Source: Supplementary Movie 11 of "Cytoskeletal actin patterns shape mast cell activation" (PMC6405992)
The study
The authors use high-resolution live microscopy to film cortical actin in RBL-2H3 cells (rat basophilic leukemia, a model mast cell line) as they activate on glass coated with TNP-BSA and IgE, which engages the FCε receptors.

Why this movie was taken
It is one of several close-ups made to examine the motor protein myosin-II alongside compact actin structures that the authors call actin patterns. The cell stably expresses Lifeact-citrine (cyan, F-actin) and MRLC2-Halo labelled with TMR dye (magenta, myosin-II). No drug treatment is mentioned. It is a single panel, a two-colour overlay: a small zoomed region of the basal membrane, in contact with the glass, imaged by extended TIRF-SIM (about 100 nm depth). Frames are 5 s apart; the printed clock runs from 0 to 410 s. It is not stated how clock zero relates to first contact with the glass. Scale bar 1 µm.

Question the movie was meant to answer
How are the F-actin and myosin-II signals arranged relative to each other in this region, and how, if at all, does each change over time?

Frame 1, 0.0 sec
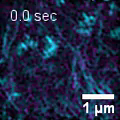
This is the basal cortex of an RBL-2H3 mast cell, the thin actin layer under the membrane pressed against antigen-coated glass. TNP-BSA and IgE on the glass engage the FcεRI receptors, and signalling from clustered receptors is known to remodel cortical actin as the cell spreads and secretes. Lifeact reports F-actin. MRLC2 is the regulatory light chain of myosin-II, which assembles into bipolar minifilaments that slide antiparallel actin filaments and so tension or bundle them. Branched, Arp2/3-built actin generally offers myosin-II less suitable tracks. The movie asks whether myosin-II sits in the compact actin patterns, beside them or elsewhere, and whether the two change together.

The cortex already holds two kinds of actin organisation. Several compact patterns, roughly half a micron across, concentrate F-actin into short, angular strokes, with little myosin-II enriched in them. Between them run thinner, dimmer bundles, some converging into a forked array, and here myosin-II overlaps actin more clearly, in elongated patches along the bundles. Elsewhere, weak myosin-II speckle is hard to separate from noise. This suggests that motors favour the linear bundles, while the patterns are probably built by polymerisation, but one frame cannot show turnover or contraction.

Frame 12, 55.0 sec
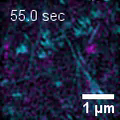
Myosin-II is now assembling and dispersing in local bursts, while the actin patterns rebuild themselves without it. Discrete MRLC2 patches appear by about 20 s, probably minifilament clusters. One on the forked bundles is strongest near 35 s and gone by 55 s; patches at the left edge and below the central pattern fade more gradually. During the burst on the fork, its arms draw into a narrower, straighter array and the outer arm dims. Motor-driven zippering would explain this, though crosslinking or loss of filaments could too.

A round MRLC2 body near the end of a short bundle at 55 s has a different origin. In the wider view of the same cell (Supplementary Movie 9), a bright round body sits about 0.5 µm beyond this field until 45 s and disappears there as this one arrives. It has therefore probably travelled about 2 µm within 10 s, which suits a moving vesicle or dye aggregate better than local motor assembly.

The patterns change their strokes between frames 5–10 s apart yet stay in roughly the same neighbourhoods, suggesting rapid polymerisation and disassembly at persistent sites. Myosin-II gathers beside them rather than inside. Several patches have little F-actin beneath them, so the earlier link to bundles is only partial; their actin may be too sparse for Lifeact to reveal.

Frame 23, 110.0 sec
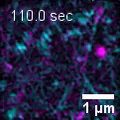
A round MRLC2 body stays beside the patterns while the linear actin around it comes apart. It wanders about half a micron, staying compact and mostly brightening, which weakens any reading of it as minifilaments collecting in place. Around 75 s a myosin-rich tail links it to the short bundle, and at 80–85 s it overlaps F-actin while its own signal dips, so it can contact actin; by 110 s it has little F-actin beneath it. A vesicle or dye aggregate is more likely than stacked motors, though its content is unknown.

The forked bundles splay into several strands by 75–80 s as MRLC2 collects along them, and then their upper arms largely disappear, leaving thin myosin-rich strands and a dim base. Motor-driven breakage could explain this, as could severing or depolymerisation. The earlier narrowing was therefore not lasting zippering.

The central and left patterns keep rearranging their strokes in place. The right-hand pattern opens into a ring about 0.5 µm across at 70 s, then scatters into separate pieces. In HeLa cells, actin vortices are rings of this size built by Arp2/3 and insensitive to myosin inhibition (PMC5316839), so this may be the same kind of structure. None of the patterns gains sustained myosin-II, which supports polymerisation-driven remodelling.

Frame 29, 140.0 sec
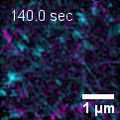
The bright MRLC2 body leaves the imaged cortex within about 10 s. It stays round and almost stationary until 125 s, then is dimmer and about 0.4 µm away at 130 s, and absent by 135 s; the wider view of the cell shows no round body in the neighbouring cortex either. A vesicle or dye aggregate moving out of the roughly 100 nm evanescent layer fits this better than minifilaments coming apart in place, though detachment of a motor cluster remains possible.

Myosin-II elsewhere still forms brief, elongated assemblies. One lies along the left edge from 130 s, beside rather than within the left pattern. Another reaches the remaining fork bundle at 130 s and overlaps its actin, then lies mostly beside it.

Actin patterns keep remodelling without myosin-II enrichment: the central one breaks up and shifts, an upper-right one looks briefly ring-like around 130–135 s, and compact F-actin near the left edge brightens sharply between 135 and 140 s. Such speed suggests local bursts of polymerisation, probably Arp2/3-driven.

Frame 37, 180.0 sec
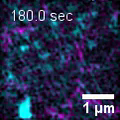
The brightest actin structure so far comes into this field from the lower edge, reshaping as it moves and with no matching rise in myosin-II. Its F-actin spot at 160 s is the rim of a larger body: the wider view of the same cell shows that body growing within about 10 s just beyond the edge, then shifting about 0.4 µm inward by 180 s. On the way it is a ring at 165 s, compact at 170 s, a ring about 0.4 µm across again at 175 s and a filled, tapering mass by 180 s. Ring and compact forms thus alternate, as in the vortex-to-aster transitions known from HeLa cells, which depend on Arp2/3 and not myosin (PMC5316839). Actin around a granule or endocytic vesicle remains possible, though no membrane marker shows one.

The earlier burst near the left edge peaks around 145 s and shrinks as an MRLC2 patch develops beside it, so motors may help dismantle it or simply occupy neighbouring cortex.

The forked bundles return by 145 s, so their earlier loss was reversible, through regrowth or re-entry into the imaged layer. Myosin-II then concentrates at their junction, strongly near 160 s, and outlasts much of the visible actin. This repeats the earlier sequence and fits motor-assisted bundle turnover, but order alone does not prove cause.

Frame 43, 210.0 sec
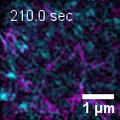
The large actin mass is dismantled over about 30 s, more slowly than it formed. It sends out a tapering tail at 185 s, then shrinks to a small, dim spot by 210 s, staying almost in place and with no myosin-II enriched inside it. Net depolymerisation, probably cofilin-assisted, could explain this without contraction, though nearby motors might still contribute.

A second burst appears near the left edge. At 185–190 s that site is a dark gap about 0.3 µm wide with only a weak, mostly one-sided F-actin border; by 195 s actin fills it, then condenses and fades. This resembles the earlier ring that filled, but the border is too faint to establish a ring, and the gap could simply be a cortical opening before new actin is nucleated there.

Myosin-II instead keeps to linear structures. MRLC2 traces the fork repeatedly, with its arms varying in clarity, and by 205–210 s overlaps F-actin in curved strands at the upper left edge. These are probably minifilament-decorated bundles, here clearly beside a compact actin pattern.

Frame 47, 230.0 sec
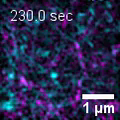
Myosin-II is gathering into longer linear assemblies, while actin foci keep forming and reshaping without enriching it. Along the fork, MRLC2 brightens at the apex at 215 s, then extends down one arm as a beaded strand nearly 2 µm long by 225–230 s, while the other arm fades. Beads lie about 0.3 µm apart, close to the known length of a myosin-II minifilament, so they may be head clusters of minifilaments in series, though noise could contribute. Near the left edge, a branched MRLC2 network overlapping faint actin condenses into a short streak by 230 s, perhaps through motor-driven bundling.

The compact actin spot beside that streak persists throughout, so not every focus is a brief burst. Another appears between 220 and 225 s, and a broader mass grows toward the lower left. A small actin ring above the fork at 215 s opens into an arc without filling, so ring-then-fill is not a general rule.

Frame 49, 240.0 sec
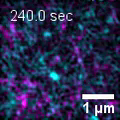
Myosin-II and F-actin briefly align along the upper part of the fork's stem, and then the actin breaks up within 5 s while much of the myosin-II stays. At 235 s MRLC2 traces the stem for almost 2 µm; Lifeact overlaps it clearly over about the upper 1 µm, with actin-rich arms crossing at the apex. By 240 s that actin is reduced to separate spots, whereas MRLC2 still marks the upper strand. The beads I likened to serial minifilaments merge there at 235 s but remain distinct along the lower stem, so the reading is weaker without being excluded. Motor-driven breakage or loss of crosslinks could explain the actin's collapse; the persisting MRLC2 argues against the whole bundle leaving the imaged layer.

Near the left edge, the short MRLC2 streak spreads into a broader patch and a second cluster brightens below it, while the broad actin mass about 0.4 µm away fades. This repeats the pairing seen around 145 s, but the small actin spot beside the streak also disperses, so general turnover is possible. The central actin focus instead grows and elongates to about 0.3 µm without enriching myosin-II, consistent with continued polymerisation.

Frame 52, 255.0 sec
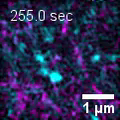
Actin assembly is spreading from one focus to several, still without matching myosin-II enrichment. The central focus widens from about 0.3 to 0.4 µm, so its growth since about 220-225 s is slower and more sustained than the earlier 5 s filling events. A faint neighbour about 0.7 µm toward the upper left brightens by 250 s. A weak actin strand, seen between the two at 245 s, gives way to a small patch that is bright by 255 s, completing a row of three. Local Arp2/3 nucleation, perhaps spreading through a shared signalling zone, could explain this, as could gathering of existing filaments. A separate focus appears right of the fork by 255 s.

Below the row, the bright MRLC2 cluster disperses while myosin-II lines an actin-containing strand about 0.8 µm long from 245 s, later concentrating at its upper end. This probably reflects minifilaments on a bundle. The nearby focus grows throughout, so adjacent myosin-II need not accompany actin loss, weakening the dismantling idea.

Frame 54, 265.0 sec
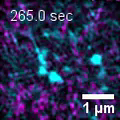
The separate actin foci are joining into a compact, multi-stroke pattern, and myosin-II still shows no enrichment within it. By 260 s the upper-left focus has lengthened into a stroke and the middle patch touches the central focus. By 265 s the stroke and middle patch form a chain about 0.8 µm long with a short side arm, while the central focus narrows its contact and tapers. Local, probably Arp2/3-driven nucleation could build this pattern, although gathering of nearby filaments remains possible. The isolated focus right of the fork widens from roughly 0.2 to 0.35 µm in 10 s, so assembly does not require joining a neighbour.

A thin actin strand now runs about 0.6 µm from the chain's upper end, and weak MRLC2 overlaps only its far part. This suggests that a bundle meets the pattern while motors stay on the linear portion. Below, the MRLC2-lined strand breaks into scattered puncta, and myosin-II along the fork shortens and dims by 265 s, so actin is growing while nearby motor assemblies disperse.

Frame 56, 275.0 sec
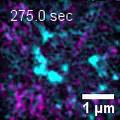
The cortex is now building branched, angular actin patterns from simple foci, still with no MRLC2 enriched inside them. Above the chain, a faint actin spot brightens into a short rod by 270 s and by 275 s has three arms spanning about 0.5 µm, a change in shape more suggestive of new filaments growing outward, probably Arp2/3-nucleated, than of motor-driven gathering, though bundle rearrangement is possible. The chain thickens and its base extends sideways, while the focus right of the fork turns from round to tapered, with a dim tail, so patterns can gain and lose actin independently.

The thin strand at the chain's upper end shortens by 270 s and is gone by 275 s, so that link was transient and the pattern does not depend on it. A broken, dim actin strand now runs from the three-armed pattern toward a short MRLC2 streak near the fork. Myosin-II otherwise clusters below the chain, as shifting patches with little matching F-actin.

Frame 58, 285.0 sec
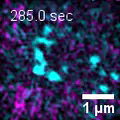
The newest actin pattern is being rebuilt rather than simply extended. By 280 s its three-armed hub has given way to a compact spot and, about 0.3 µm below, a dim bar lying across the line of the former main arm. The bar then brightens to about 0.65 µm long by 285 s, without MRLC2 enriched in it. Loss of F-actin at the hub alongside new assembly nearby probably explains this, although existing filaments could have been reoriented.

The chain's upper stroke thickens by 280 s, then its join to the base narrows by 285 s, when the central focus, bridged to the base at 280 s, is nearly separate again. Links within a pattern are therefore as labile as its strokes. The focus right of the fork loses its tail and rounds up.

Myosin-II follows a different course: the streak near the fork shrinks to a spot and disperses, along with the broken actin strand, while an MRLC2 cluster about 1.2 µm from the chain's base brightens in place. Motors there are probably accumulating on sparse actin, too far away to be reshaping the patterns by direct contact.

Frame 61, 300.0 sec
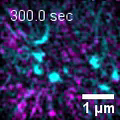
The cortex is taking the compact chain apart while drawing the newest pattern into a continuous curve. The chain's narrow join breaks by 290 s, nearly closes at 295 s and is open again at 300 s, leaving a smaller, notched base beneath a triangular piece; the central focus rounds up alone. Net disassembly at weak junctions probably explains this, without MRLC2 enriched there. Above, the dim spot stretches downward as the bar loses its far end, and by 300 s the two form an arc about 0.6 µm long. New filaments could have bridged the gap, or existing ones bent together.

Myosin-II instead organises into lines. Toward the upper left, an MRLC2 streak at 290–295 s gives way to two roughly parallel strands that overlap actin, one continuing as faint actin toward the arc. Motors again occupy the part away from the pattern, as at 265 s. The cluster below the chain spreads into several elongated strands, some with weak actin, so its earlier brightening was not lasting accumulation; minifilaments probably redistributed or turned over along sparse bundles.

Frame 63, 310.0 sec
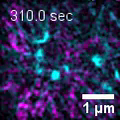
The cortex is dismantling the remains of the chain, with F-actin falling in both pieces at once and no MRLC2 enriched in either. The triangular piece rounds up by 305 s, then dims into a taper, while the notched base shrinks to a small spot. By 310 s only a faint strand lies between them. The central focus stays bright but narrows from about 0.38 to 0.27 µm. Net depolymerisation, perhaps cofilin-assisted, fits this parallel loss, though some actin could have left the imaged layer. The small focus beside it lengthens and the arc persists, flattening and then bending more sharply, so disassembly is local.

Toward the upper left, myosin-II concentrates into a spot by 305 s and a streak about 0.5 µm long by 310 s, ending near a mixed actin–MRLC2 patch just short of the triangular piece. Motors might pull there, but the base and central focus shrink without such a neighbour. Below, an MRLC2 strand visible at 305 s breaks into puncta, consistent with minifilament turnover.

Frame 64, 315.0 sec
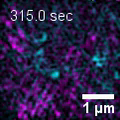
Lifeact signal falls across nearly every actin pattern at once, including the arc, the central focus and foci more than 1 µm away, but this step is not faster disassembly. In the wider view of the same cell, Lifeact halves in the same 5 s everywhere, including the leading edge many micrometres away, and MRLC2 weakens too, by about a fifth. A drop in focus or a lift of the basal membrane explains that better than a signal acting on actin, so the absolute dimming says little about turnover.

Changes in shape are firmer evidence that the actin is still being rearranged. The focus right of the fork opens from a compact, notched body into short arms about 0.4 µm across, again without MRLC2 enriched in it, probably through filament growth or uneven loss. The chain's base loses its distinct spot, leaving faint strands, which continues its earlier decline.

Myosin-II keeps its arrangement: the upper-left streak persists beside its parallel strand, and a small MRLC2 spot sharpens near the fork. Below the patterns, MRLC2 puncta keep regrouping, probably reflecting minifilament turnover.

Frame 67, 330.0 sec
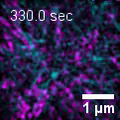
The cortex is losing its compact actin patterns and shifting toward linear bundles, while myosin-II becomes more prominent around the shrinking patterns. Lifeact recovers at 320 s in the arc and both bright foci, as it does across the cell, so the synchronous dimming at 315 s was mostly a brief change in focus or membrane height.

The patterns then shrink over 10 s: the arc loses its upright arm and flattens to a thin bar, the central focus contracts to about 0.2 µm and dims, and the focus right of the fork narrows to a faint bar. MRLC2 does not fall with them, which makes net actin depolymerisation more likely than another shift.

Within about 0.4 µm of the patterns, MRLC2 since 295 s averages about a fifth more than while they were largest, whereas cortex farther out hardly changes; inside them it stays low until the actin is nearly gone. Upper-left MRLC2 strands extend toward the chain's remnant, where myosin-II and actin overlap by 330 s, and an MRLC2 arch forms below the central focus. Two roughly parallel actin strands also appear toward the lower right by 320 s. Motors may help dismantle pattern edges or load onto bundles freed by disassembly, but the rise is modest beside ordinary regional swings, and timing cannot separate these.

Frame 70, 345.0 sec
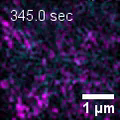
The cortex has now lost its compact actin patterns, while myosin-II stays and begins to occupy the sites they leave. By 335 s the flat bar left from the arc and the focus right of the fork are no longer distinct, and the central focus has faded to a faint smear that is gone by 340 s. The cell's leading edge, seen in the wider view, is then almost as bright as when these foci stood out at 320 s, so net depolymerisation with little new nucleation is likely. Falling receptor-driven Arp2/3 activity could explain this. The further dimming at 345 s is different: Lifeact and MRLC2 both fall across the whole cell, as at 315 s, so the fading of the lower-right actin strands cannot be read as loss of linear actin.

Myosin-II holds two regions: the roughly parallel upper-left strands, still clear at 345 s with weak actin alongside, and the lower-left cluster, which keeps regrouping. The arch below the central focus breaks into puncta, and MRLC2 at the vacated central site rises by about half, to the level of nearby cortex, by 335–340 s. Motors thus enter mostly as the actin goes, which suits branched actin having kept them out, or a general spread of myosin-II.

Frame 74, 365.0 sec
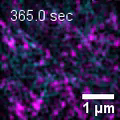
The imaged cortex fades and returns as a whole, and what comes back is sparse linear actin with brighter myosin-II clusters, not the compact patterns. Lifeact and MRLC2 both sink to a minimum around 355 s and recover by 365 s; in the wider view of the cell the leading edge does the same, so a focus or membrane-height change explains most of the dimming and brightening. Its recovery makes the remaining difference informative: with the leading edge as bright as before, no compact pattern is there, so their loss is real. By 365 s thin, crossing actin strands form a loose mesh between the upper-left and lower-left myosin-II regions; this linear actin may have persisted unseen or regrown.

The upper-left MRLC2 strands shorten into patches, with actin strands now running alongside. At the lower left, an MRLC2 streak about 0.6 µm long at 360 s condenses into a compact cluster by 365 s, and actin strands extend from its upper end. Another spot, toward the upper right, stays bright from 360 s near converging strands. Minifilaments are probably collecting where filaments meet, perhaps by contraction, though no actin is clearly seen being pulled inward.

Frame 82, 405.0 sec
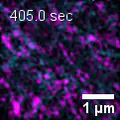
The cortex is settling into a state where myosin-II holds a few long-lived assemblies on sparse linear actin, and no compact pattern re-forms. At the lower left, two MRLC2 clusters persist for the whole 40 s, far longer than the early bursts. They stay roughly 0.5-0.6 µm apart without converging, which weakens my suggestion that contraction gathers them; local retention of minifilaments, with turnover within each cluster, is more likely.

The upper-left patches lengthen again by 370 s, and the outer one is a streak about 0.5 µm long at 405 s, so their shortening was temporary. Beside it, an actin strand remains through several rearrangements and overlaps MRLC2 along much of its length, probably as a motor-decorated bundle. The crossing mesh below becomes patchier, so its recovery was limited.

Centrally, puncta at 400 s give way to a thin MRLC2 strand about 0.6 µm long at 405 s with little visible actin, perhaps minifilaments aligning on filaments too sparse for Lifeact to reveal.

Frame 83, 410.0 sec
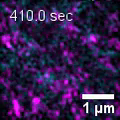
Myosin-II keeps its stable sites while rearranging within and between them, and the cortex ends the movie without a compact actin pattern. Both lower-left MRLC2 clusters hold their positions, still about 0.6 µm apart, and the upper-right spot persists. The outer upper-left streak breaks into a broader patch and a short bright spot, and the actin–MRLC2 overlap beside it weakens, so motor-bundle contacts remain labile even at a lasting site. The central MRLC2 strand separates into puncta within 5 s, so my suggestion of minifilaments aligning there is weak; chance grouping or noise could explain it. Diffuse F-actin around an MRLC2 spot below it is too faint to call a new pattern.

Over the whole movie, compact actin patterns rebuild and then disappear without sustained MRLC2 enrichment, while myosin-II lies beside them, partly on linear actin. The last bright patterns hold less MRLC2 than the cortex around them, and it rises modestly at their margins as they dissolve. This favours pattern turnover through actin assembly and disassembly, probably Arp2/3-driven, over contraction within patterns. Without myosin inhibition it cannot exclude motors at the margin helping disassembly.

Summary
The basal cortex of this mast cell maintains two actin organisations on the antigen-coated glass. Compact patterns concentrate F-actin in short strokes, spots and occasional rings, probably through Arp2/3-driven assembly: Arp2/3 is strongly enriched in such patterns in another movie of this study. Thinner bundles and strands lie between them, and myosin-II partly overlaps these, probably as minifilaments.

Early patterns rebuilt within 5–10 s but largely dispersed by 210 s, apart from local bursts at 140–195 s. Meanwhile MRLC2 repeatedly gathered on a forked actin array that appeared and disappeared, notably at 35, 75–80, 160 and 235 s. A bright round MRLC2 body at 55–130 s came from outside the field and was probably a vesicle or dye aggregate. From about 220 s new foci grew, joining and branching into a second set of patterns by 265–275 s. These broke up from 290 s and were gone by 340 s. The dimmings at 315 and 345–355 s affected both signals across the whole cell and were mostly changes in focus or membrane height; the patterns stayed absent after signal returned at 365 s.

Linear actin was then visible again, while myosin-II formed longer-lived clusters that persisted to 410 s, some with little visible actin. Receptor signalling is known to remodel cortical actin, but its activity was not measured here.

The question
The movie answers the arrangement clearly and the changes over time largely; the cause of those changes it does not answer. F-actin patterns and myosin-II are mostly separate. In the early patterns MRLC2 is about level with surrounding cortex; in the brighter second set it is about a third lower than in cortex farther out. Overlap occurs mainly on linear actin, as at 0, 210 and 235 s, but is incomplete. Actin patterns form, change shape and disappear within seconds to tens of seconds (265–340 s). Myosin-II also regroups within seconds, yet brightens gradually through the movie, by about 1.8-fold overall, here and across the cell. As the second patterns dissolve (295–330 s), MRLC2 within 0.4 µm of them rises by about a fifth, then spreads into their former sites. That could mean motors aid disassembly or follow it. In B cells, active myosin IIa likewise lies outside Arp2/3-built actin foci, which form without its activity (PMC6917489).

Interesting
1. Rings and compact forms interchange: one pattern opens into a 0.5 µm ring at 70 s, and another alternates ring and filled shapes at 165–180 s. HeLa actin vortices are similar in size and turn into asters through Arp2/3 rather than myosin (PMC5316839). Confidence is moderate for the shapes, low for identity; actin around a granule or endocytic vesicle is an alternative. Faster imaging with an Arp2/3 label and a pH-sensitive granule reporter would test it.

2. The second set of patterns is part of a cell-wide process. In Supplementary Movie 9 this field lies inside a ring-shaped zone of bright patterns that closes inward by more than 2 µm, with myosin-II stronger outside it; the zone reaches this field around 250–300 s and then disappears. Confidence is high for the context and low for the cause. Cdc42 or N-WASP reporters and Arp2/3 inhibition would test what drives it.

3. Myosin-II is low where actin is densest, rises at pattern margins during disassembly and finally forms clusters lasting over 40 s. The cortex may move from assembly-dominated to motor-rich. Confidence is moderate for this order and low for a causal switch: the margin rise is modest beside regional swings, and MRLC2 was already rising cell-wide. ROCK or myosin inhibition and MRLC2 photobleaching recovery would help.

